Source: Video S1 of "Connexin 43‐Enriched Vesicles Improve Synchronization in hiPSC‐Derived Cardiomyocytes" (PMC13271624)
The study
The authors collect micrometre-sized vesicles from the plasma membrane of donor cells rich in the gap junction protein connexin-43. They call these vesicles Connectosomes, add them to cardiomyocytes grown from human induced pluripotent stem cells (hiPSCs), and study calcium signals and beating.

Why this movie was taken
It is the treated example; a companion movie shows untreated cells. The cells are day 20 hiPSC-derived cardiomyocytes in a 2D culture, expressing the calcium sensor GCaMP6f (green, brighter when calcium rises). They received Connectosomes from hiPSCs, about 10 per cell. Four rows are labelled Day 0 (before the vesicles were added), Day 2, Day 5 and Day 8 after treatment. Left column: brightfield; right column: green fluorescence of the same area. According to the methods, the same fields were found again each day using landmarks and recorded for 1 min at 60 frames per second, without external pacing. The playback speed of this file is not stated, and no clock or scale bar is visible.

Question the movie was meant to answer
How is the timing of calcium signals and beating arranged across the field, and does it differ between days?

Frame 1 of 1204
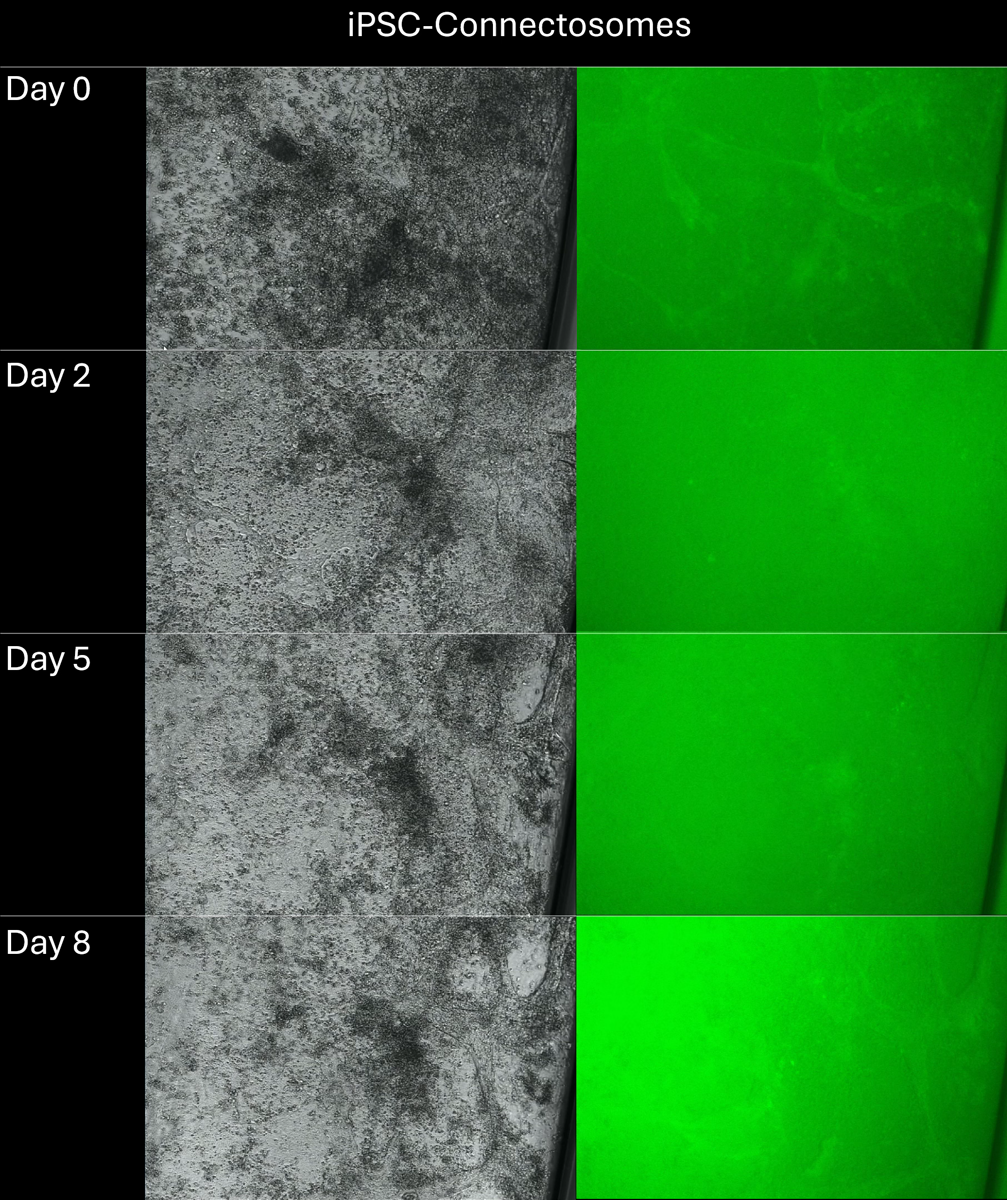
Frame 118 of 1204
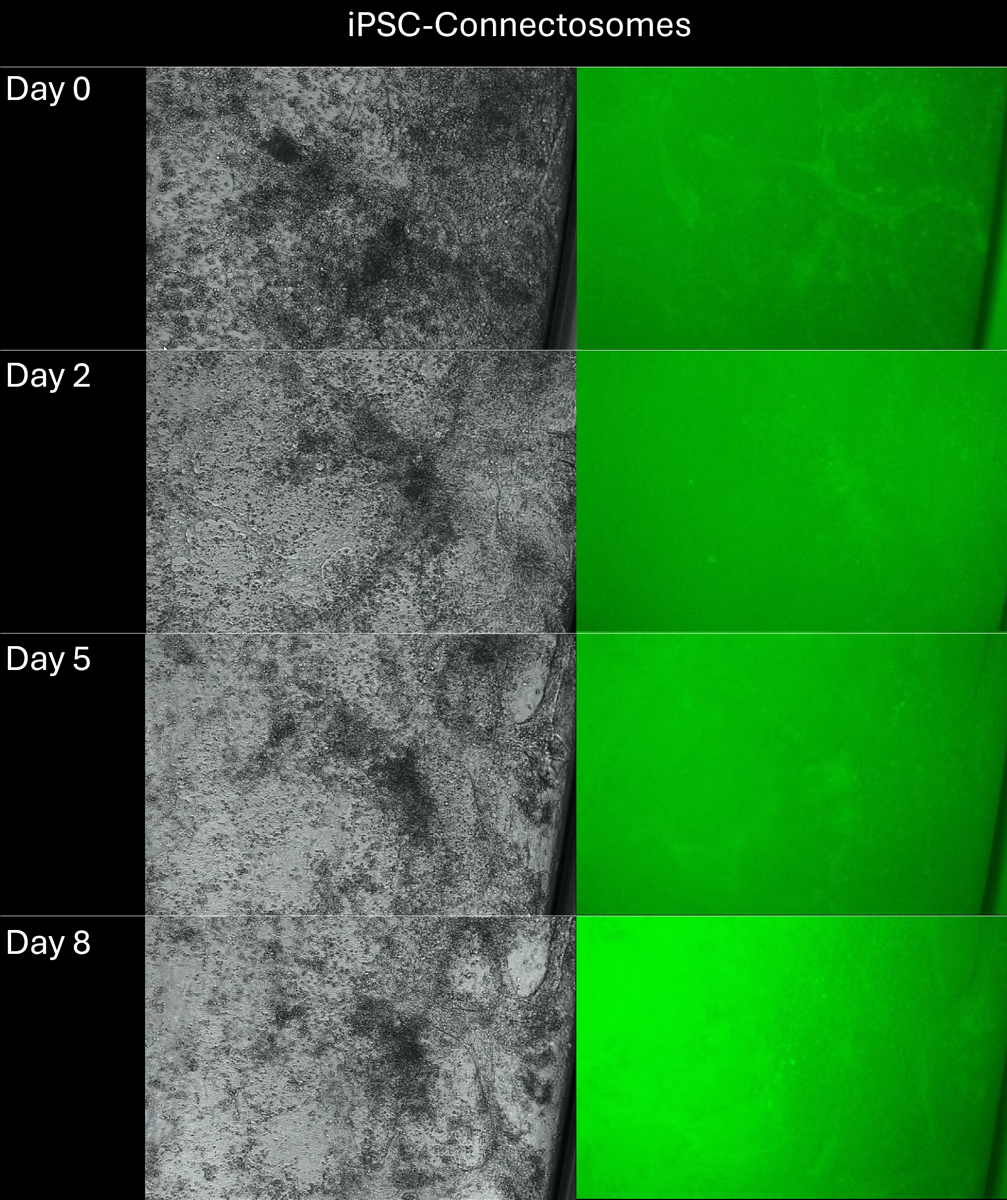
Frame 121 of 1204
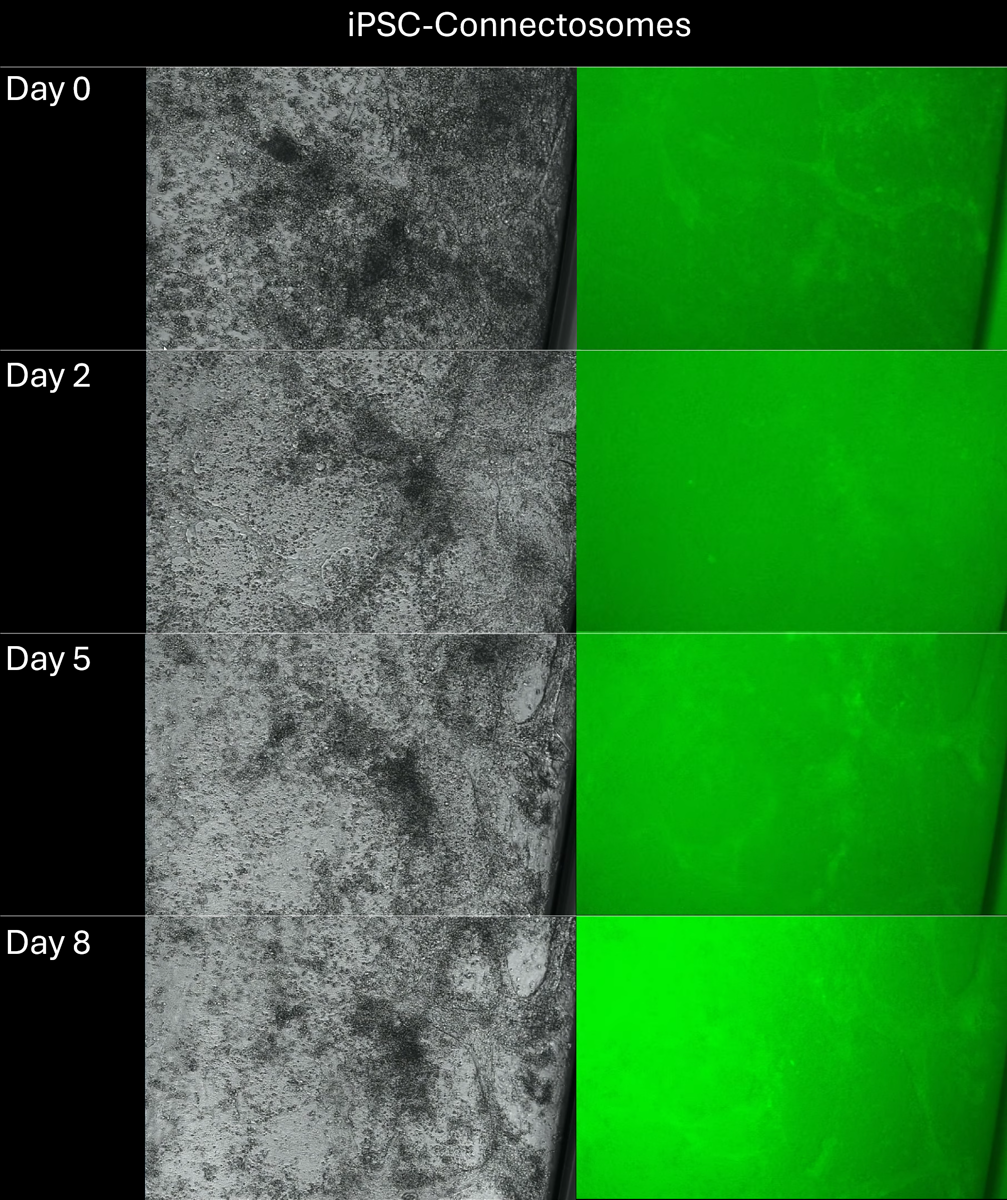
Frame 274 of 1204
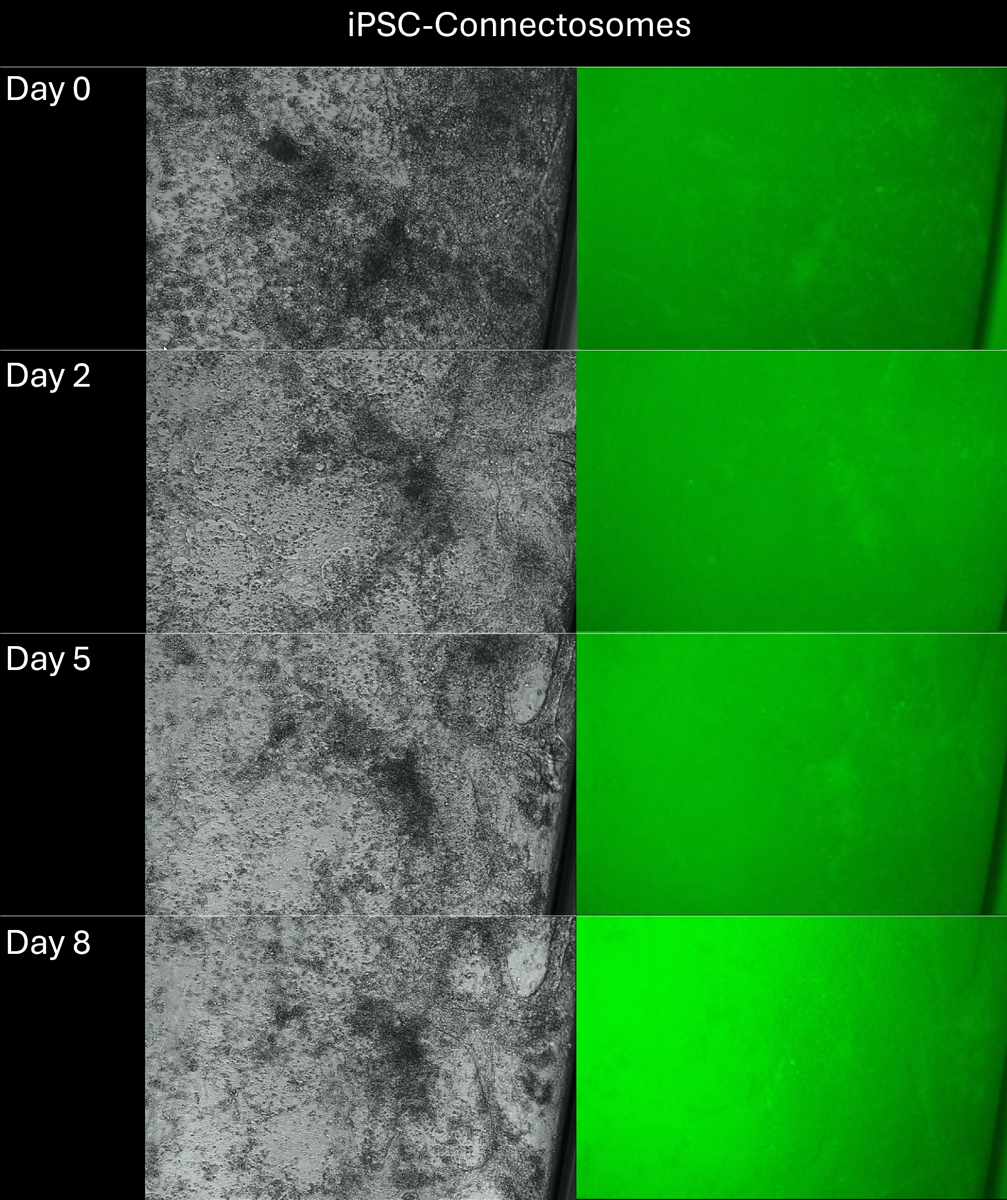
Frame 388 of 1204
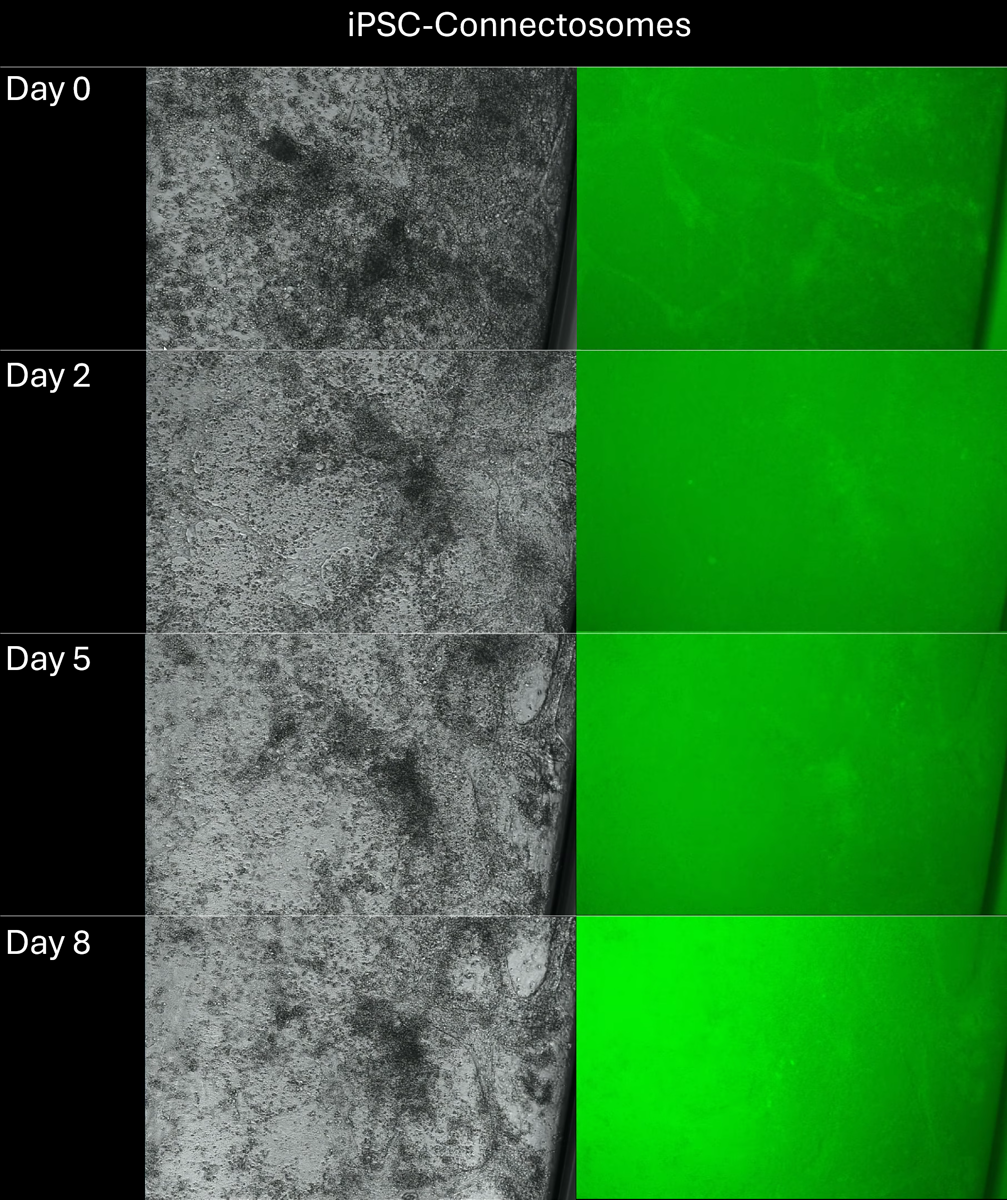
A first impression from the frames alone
Network recovery time alone could explain the Day 0 block, and later days never repeat that challenge. Frames: at Day 0 a network transient lasts about 45 frames at half height, and the failing arc impulse arrives about 43 frames after the network upstroke, while it is still decaying. At Day 5 the transient lasts about 38 frames but beats come about every 111. The ratio of driving interval to transient length is thus about 1.1 at Day 0 and 2.9 at Day 5, and this comparison does not depend on playback speed. Known: myocytes are refractory until they repolarise. Inference: the change to 1:1 could need no gain in gap junction coupling, because no impulse as early as the Day 0 one is seen later. Calcium duration is only a proxy for refractoriness.

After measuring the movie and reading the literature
Slower beating could explain restored heart-cell synchrony
In one treated field, a strand of heart cells beat exactly twice for every beat of its neighbouring network before treatment and never challenged the network that early again, and in the one untreated field two connected regions also dropped beats when driven fast and followed every beat when slow, so these two movies cannot tell slower beating from stronger coupling.

The deciding tests are missing: no pacing, voltage or refractory measurement exists for these fields, so cause is inferred here and only timing is seen.

A network may ignore an impulse because it is poorly connected to the source or because it has not recovered. The first reader proposed that recovery alone could explain this movie's change from partial to full following.

The observation holds. At Day 0 the lower-left strand beats every 49.2 frames, the network every 98.4. Twelve of 24 strand impulses conduct and 12 fail, alternating. Failing ones arrive 0.88-1.10 mean transient lengths after the network's upstroke, while calcium is still raised. Afterwards 0 of 20 intervals is that early: one on Day 2 (14 lengths), ten on Day 5 (2.8-3.0), nine on Day 8 (4.9-7.3), all conducted. Playback speed cancels in these ratios.

The untreated field is the available control. From its right-hand column to its lower-right network, 7 of 21 beats are dropped on Day 5, with delay longer after short recovery (10.4 against 4.7 frames, p = 0.007), and 5 of 14 on Day 2. On Day 8, at a slower rhythm, 0 of 5 are dropped. Partial following became full without vesicles between these two regions. I do not extend this to the whole field: the upper-left cluster's apparent locking did not pass an interval shuffle (6.7%), and one fragment beats separately.

Several measurements limit the idea. At the untreated middle strand, Day 2 beats fail at up to 2.88 lengths, overlapping treated Day 5; using 75%-decay time they separate (1.91 against at least 2.28). Those Day 2 beats fail although receiver calcium is almost gone, and the Day 2 delay change is not significant (p = 0.17). Calcium outlasts the action potential about 2.4-fold in hiPSC cardiomyocytes. So unfinished calcium recovery alone does not set the block; slow excitability, weak coupling or source-sink mismatch is needed. Blocked strand beats are also smaller, and treatment could itself slow the rhythm.

The source paper reports synchrony as peak-timing spread; I found no rate or pacing analysis, and its model uses one period. Supplementary images could not be displayed.

Conclusion: observation confirmed; slowing is a real confound and probably sufficient in this field (about 0.55); recovery as sole cause is unlikely (about 0.2). With one treated and one untreated field, this does not overturn the paper's group data. Rate-dependent block is classical, so this is a new case of a known kind. Pacing both groups at matched intervals with voltage imaging would decide.

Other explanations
1. Connectosomes raised coupling and removed the block (authors). For: their group MAD and dye-transfer data. Against: the early challenge is not repeated in this field, and the untreated field also reached 1:1 between the same two regions. Not excluded; about 0.3 as a necessary cause here.
2. Treatment or better coupling slowed the rate, restoring 1:1 indirectly (joined clusters beat slower, PMC8178324). The untreated field also slowed by Day 8 (in file frames; panes may play at different speeds). About 0.2, compatible with the best reading.
3. Weak source: blocked arc beats are smaller (0.79 vs 1.00) and briefer (19 vs 27 frames) than conducted ones; could be cause, result, or network glow. About 0.15.
4. Chance 2:1 of two independent oscillators: rejected; delay SD under 2 frames over 12 of 12 conducted beats.
5. Drift, looping or playback: rejected for the ratios. Tissue change between days (holes in brightfield) or altered contact: not excluded.

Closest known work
Nearest: PMC4217357 (opened), review of source-sink mismatch and conduction block; same mechanism class, no vesicles or day series. What is left as new is only the measured case: interval-to-recovery ratios in one treated and one untreated hiPSC-CM field, showing that rate is a confound.
PMC10920281 (opened): frequency-dependent slowing in rat monolayers coupled to myofibroblasts; slowing, not 2:1 block.
PMC6078349 (opened): calcium transients outlast action potentials in hiPSC-CMs; limits the proxy.
PMC8178324 (opened): joined hES-CM clusters synchronise at a slower rate; no conduction block.
PMC4710702 (opened passages): calcium synchrony of untreated iPS-CM clusters changes with culture; no block ratios.
PMC10813327 (opened passages): Cx43 engineering in hPSC-CMs; no matching rate test in passages read.
Rate-dependent 2:1/Wenckebach block is textbook (established knowledge).

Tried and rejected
Narrowed after re-testing: the untreated Day 8 upper-left cluster looked locked 1:1 at a lag of 47.8±4.3 frames, but shuffling its five intervals gives as small a spread in 6.7% of orders and the interval correlation is only 0.64 (n = 5), so locking is not shown and is no longer claimed. Also dropped: 'every treated ratio exceeds every untreated block' (true for the lower-right region, not for the middle strand in FWHM). Looked for looped calcium frames (none) and hidden arc beats on later days (none). A crude 'rise outside beats' test was uninformative because of stepped frame updates; the first Day 5 arc trace was spoilt by background subtraction and replaced. Untreated Day 0 drops (1.27-1.30 FWHM, n = 2 with an interval; one conducted at 1.35) are too few to lean on. No rates in hertz: playback speed unknown.

